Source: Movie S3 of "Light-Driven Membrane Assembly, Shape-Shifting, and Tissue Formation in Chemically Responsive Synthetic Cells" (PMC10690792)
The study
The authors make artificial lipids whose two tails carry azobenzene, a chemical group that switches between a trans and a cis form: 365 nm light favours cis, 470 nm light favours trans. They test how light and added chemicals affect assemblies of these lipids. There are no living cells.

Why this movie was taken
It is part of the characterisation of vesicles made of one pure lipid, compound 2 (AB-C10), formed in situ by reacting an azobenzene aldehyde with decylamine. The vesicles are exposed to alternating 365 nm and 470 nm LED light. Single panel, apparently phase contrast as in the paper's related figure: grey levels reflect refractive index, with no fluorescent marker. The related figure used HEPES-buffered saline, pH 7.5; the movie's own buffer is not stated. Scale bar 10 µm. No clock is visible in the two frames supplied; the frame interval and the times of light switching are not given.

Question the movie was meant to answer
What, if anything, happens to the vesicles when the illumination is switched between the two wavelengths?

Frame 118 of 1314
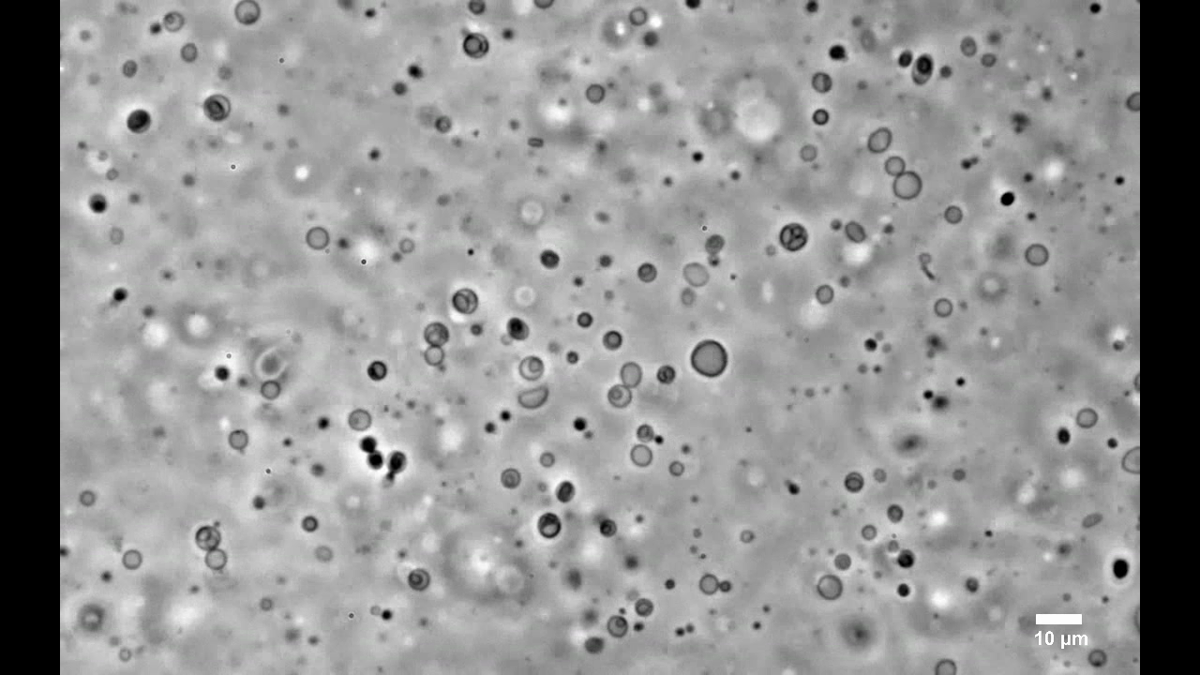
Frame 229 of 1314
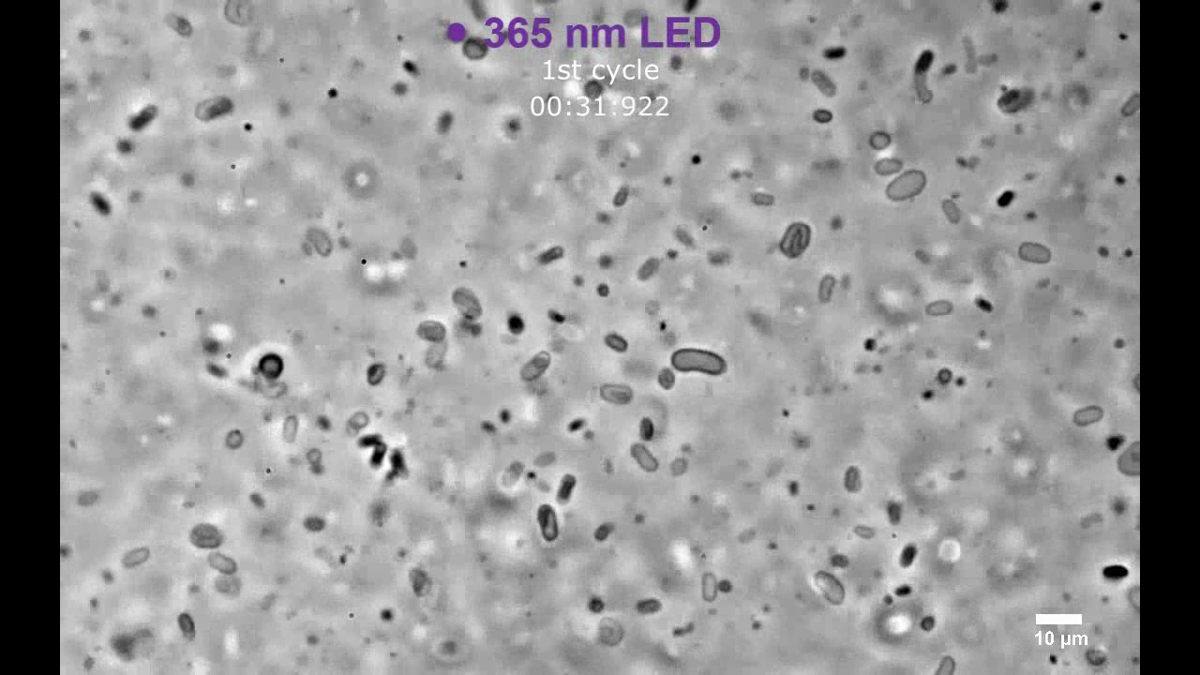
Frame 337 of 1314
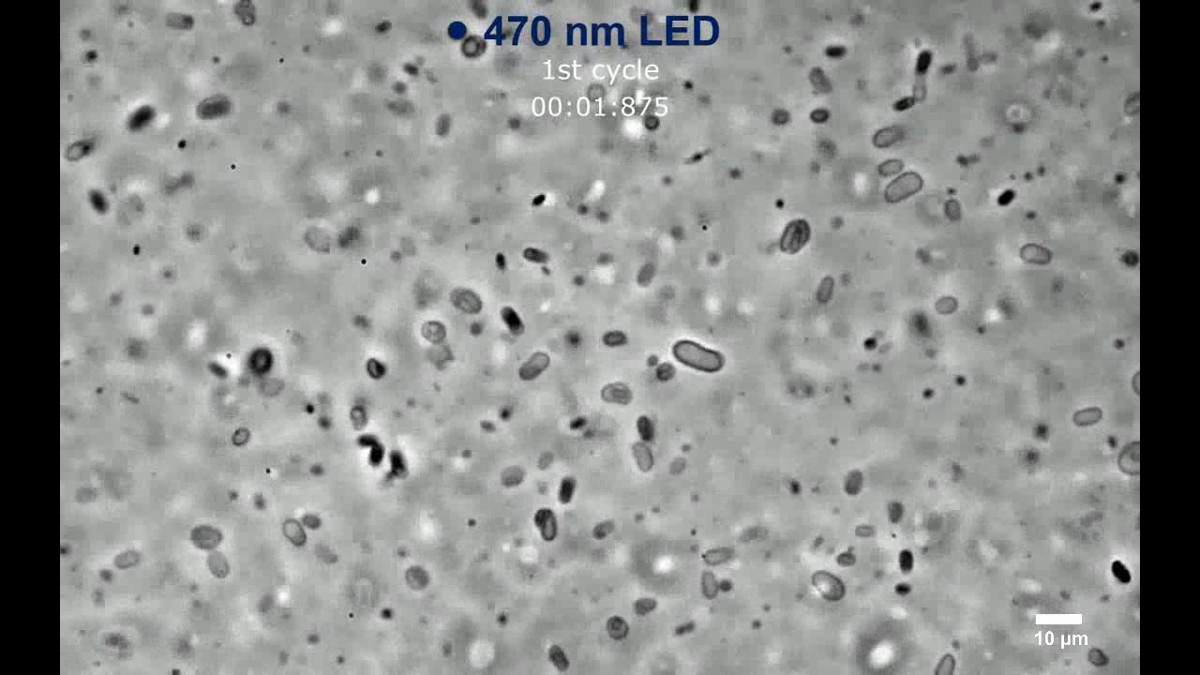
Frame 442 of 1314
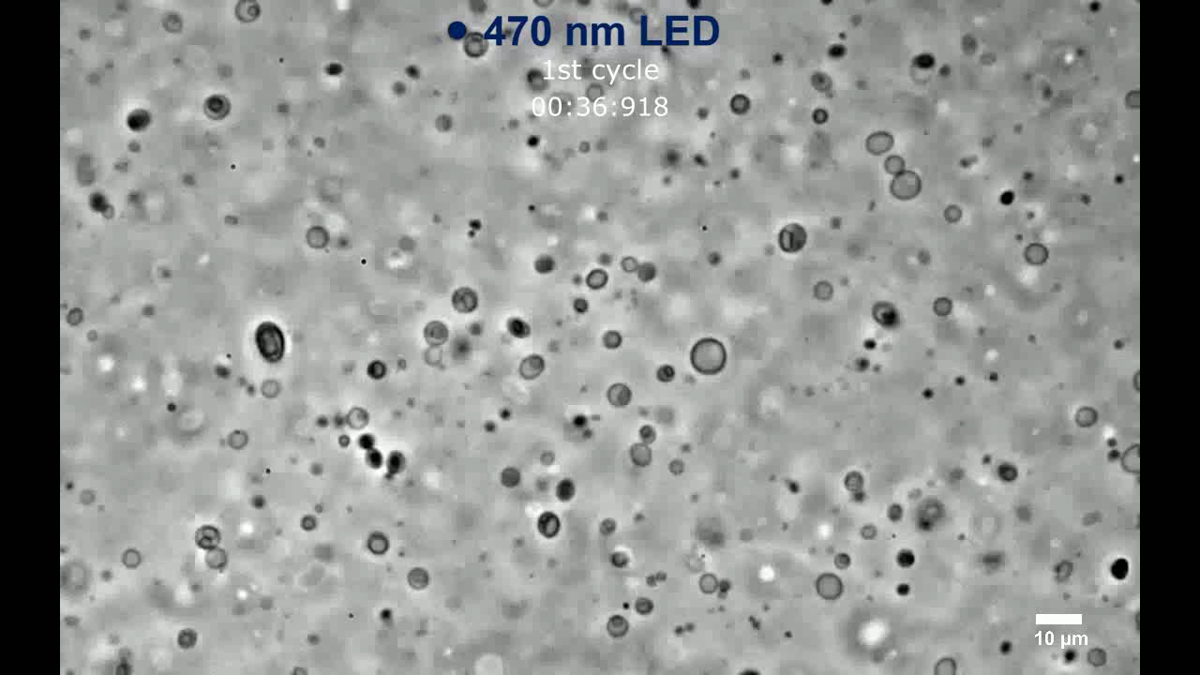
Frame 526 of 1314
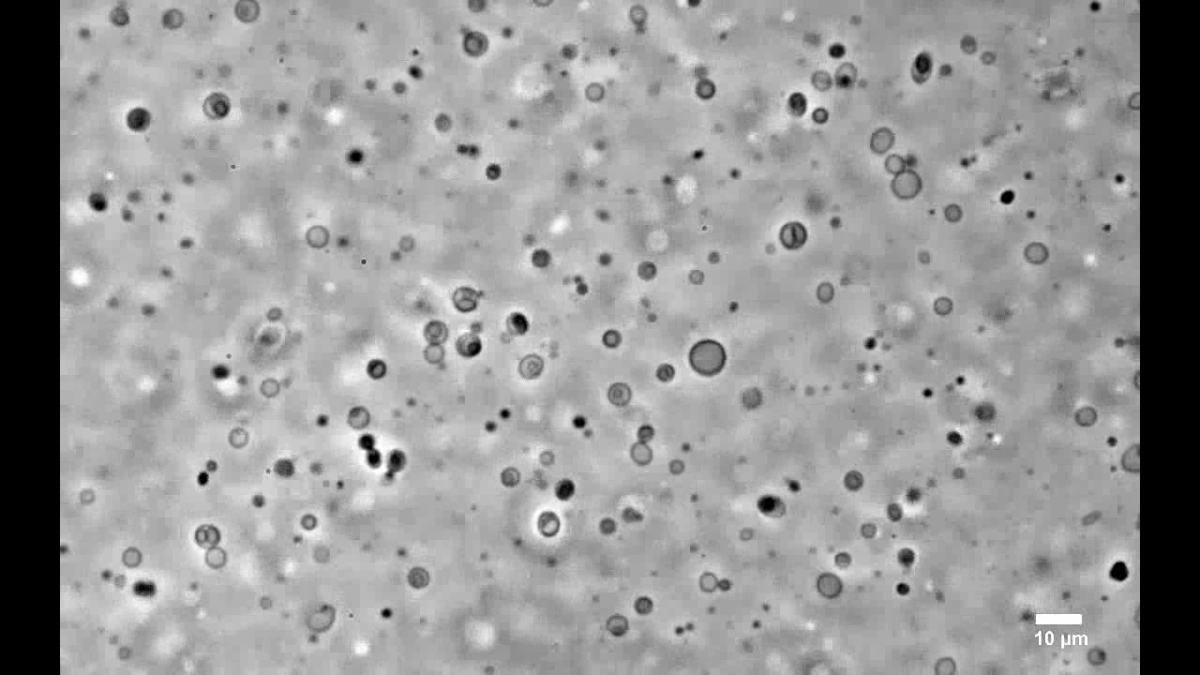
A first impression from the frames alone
The largest capsule looks too small in volume, and not clearly larger in area, for simple membrane expansion. The noted sizes are about 8 µm round and about 12.5 by 5 µm elongated. Treated as a round-ended cylinder, that capsule has about 196 µm² of surface and 213 µm³ of volume, against about 201 µm² and 268 µm³ for the sphere. As a body of revolution it would therefore have lost 20-30% of its volume at nearly constant area, and regained it three times. Reversible water flow of that size has no obvious driving force. The alternative in the notes, a form deeper than it is wide, would mean a disc-like vesicle standing on edge for about a minute in each cycle, unexpected for one resting on glass unless it is pinned. Neither reading is established, and a few tenths of a micrometre in width changes the numbers.

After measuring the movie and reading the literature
One light-squeezed capsule may be deeper than wide
Under ultraviolet light one large artificial vesicle (1 of 19 measured, in 3 of 3 cycles) becomes a rod whose outline is too thin to hold its original contents if it is round in cross-section, and it may be deeper than it looks rather than emptied and refilled, but its depth was never imaged.

The test that would settle this, a measurement of depth, cannot be made from this movie. What follows concerns one vesicle.

Azobenzene-lipid vesicles turn from spheres to rods under 365 nm light and back under 470 nm. If the membrane expands while the contents stay put, a sphere can become a rod of equal volume. The reader noticed that the largest vesicle seems too thin for this.

The thinness is real in the pixels. Treated as a body of revolution, the rod has 30-33% less volume at the most generous edge and about 40% less at the dark ring, in 3 of 3 cycles. Apparent area also falls, by 10-18%, so "nearly constant area" is wrong. An edge error would need nearly half a micrometre per side. The edge band is equally thick in sphere and rod, so focus did not visibly change.

How unusual the vesicle is depends on the edge. At the outer edge it is the only 1 of 19 below a volume ratio of 0.75, and 11 of 19 lie within 0.9-1.1, as ordinary volume-conserving prolates should. At the ring edge 7 of 19 are below 0.75 and another equals it. Small vesicles suffer most from edge choice, but among the 7 larger ones a second is also low, and no neighbour matches this one in size. Measurement spread therefore remains a serious rival.

True water loss is less likely but not excluded. The change takes about two seconds; at ordinary permeability that needs 110-400 mM of gradient, beside a 121 mOsm/kg buffer. Light-opened pores would relax this. The return to the same round volume within 1% favours conserved contents. A darker lumen in the rod fits either view.

The reading I prefer, at about 45%, is that this vesicle is deeper than wide. A depth of 5.9-6.7 µm would conserve volume with 13-18% more membrane, compatible with known azobenzene area gains and the paper's 26%. It re-elongates at nearly the same angle each cycle, suggesting a tether, which is inference.

The paper reports the cycle, aspect ratios and early expansion, and draws rods; the passages read do not balance rod area and volume. The nearest opened paper, PMC10625111, already warns that one projection cannot give area. What is left is a caution and one unexplained vesicle. Movie S2 ends too early to test it.

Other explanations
1. Systematic optical or contour error on an ordinary prolate (about 30%). For: edge choice moves the 19-vesicle median from 1.01 to 0.87 and the count below 0.75 from 1 to 7; three vesicles exceed 1.1, showing scatter both ways; pixels are enlarged and compressed. Against: 0.45-0.5 µm per side needed; edge-band thickness unchanged; a thin-shell blur model shifts both shapes alike, though it is not a full phase-contrast simulation.

2. Real water loss and refilling (about 15%). For: UV pores are known in azobenzene-containing vesicles; a concentrated lumen would be darker. Against: apparent volume falls within about 2 s (frames 142-148), about 0.2 µm/s. At an assumed water permeability of 30-100 µm/s this needs 110-400 mM, against 121 mOsm/kg of buffer; at 1000 µm/s or through pores only ~11 mM, so not excluded. Area would also have to fall although cis lipid should expand it.

3. Membrane hidden in tubes, folds or buds (about 5%). Could explain missing area, not missing volume.

4. All rods are discs on edge (about 5%). Predicted projected area ratio 0.79 at aspect ratio 2, prolate 1.23; measured 1.16-1.18. One tumbling vesicle (1 of 2 mobile tracks found; only this one inspected) shows long and small end-on views. For the largest vesicle a full rounded disc would hold about 1.6 times too much at the ring edge (hand arithmetic).

5. Out-of-plane tilt. About 60 degrees needed (hand arithmetic), leaving ends defocused; both are sharp.

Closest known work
Nearest: PMC10625111 (opened at passages). Azo-PC giant vesicles gain area and change shape under UV, reversibly with blue. It states that a vesicle round in projection may be an oblate flattened by gravity, so area cannot be read from one projection, and uses an electric field to force axisymmetric prolates. What is left as new: only the numerical volume and area deficit of 1 rod-shaped vesicle in another lipid.

PMC9780837 (opened at passages): reversible sphere-prolate change and UV pores; argues the shapes would need at least ~20% deflation that osmolarity could not supply, and proposes pores. Same puzzle; differs in POPC mixture and measured sucrose leakage.

PMC6096984 (opened at passages): F-azo makes deflated vesicles prolate then budded, reversibly; excess area as reduced volume. Differs: added photoswitch, budding.

PMC9536078: search result only; photolipid doping alters vesicle shape.

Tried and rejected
Constant apparent area: wrong, it falls 10-18%. Focus change as the cause: no support, edge-band thickness unchanged. Ring-edge shift: not supported by a simple model. All rods as discs: rejected by projected area. Claim that neighbours clearly lack the deficit: narrowed, true at the outer edge (1 of 19 below 0.75), not at the ring edge (7 of 19). Not used as evidence: aspect ratio against volume ratio, r = -0.80, because width error alone creates it; yet the two most elongated of the 7 large vesicles (2.56, 2.21) are also the two lowest, which fits width error as well as real depth. The 1.27 vesicle at (792,237) has internal structure. A check returned nothing and was replaced. 15 frames failed segmentation and some cycle-3 frames merged with a neighbour, so medians were used. Searches 22, 28, 29 found no closer paper.

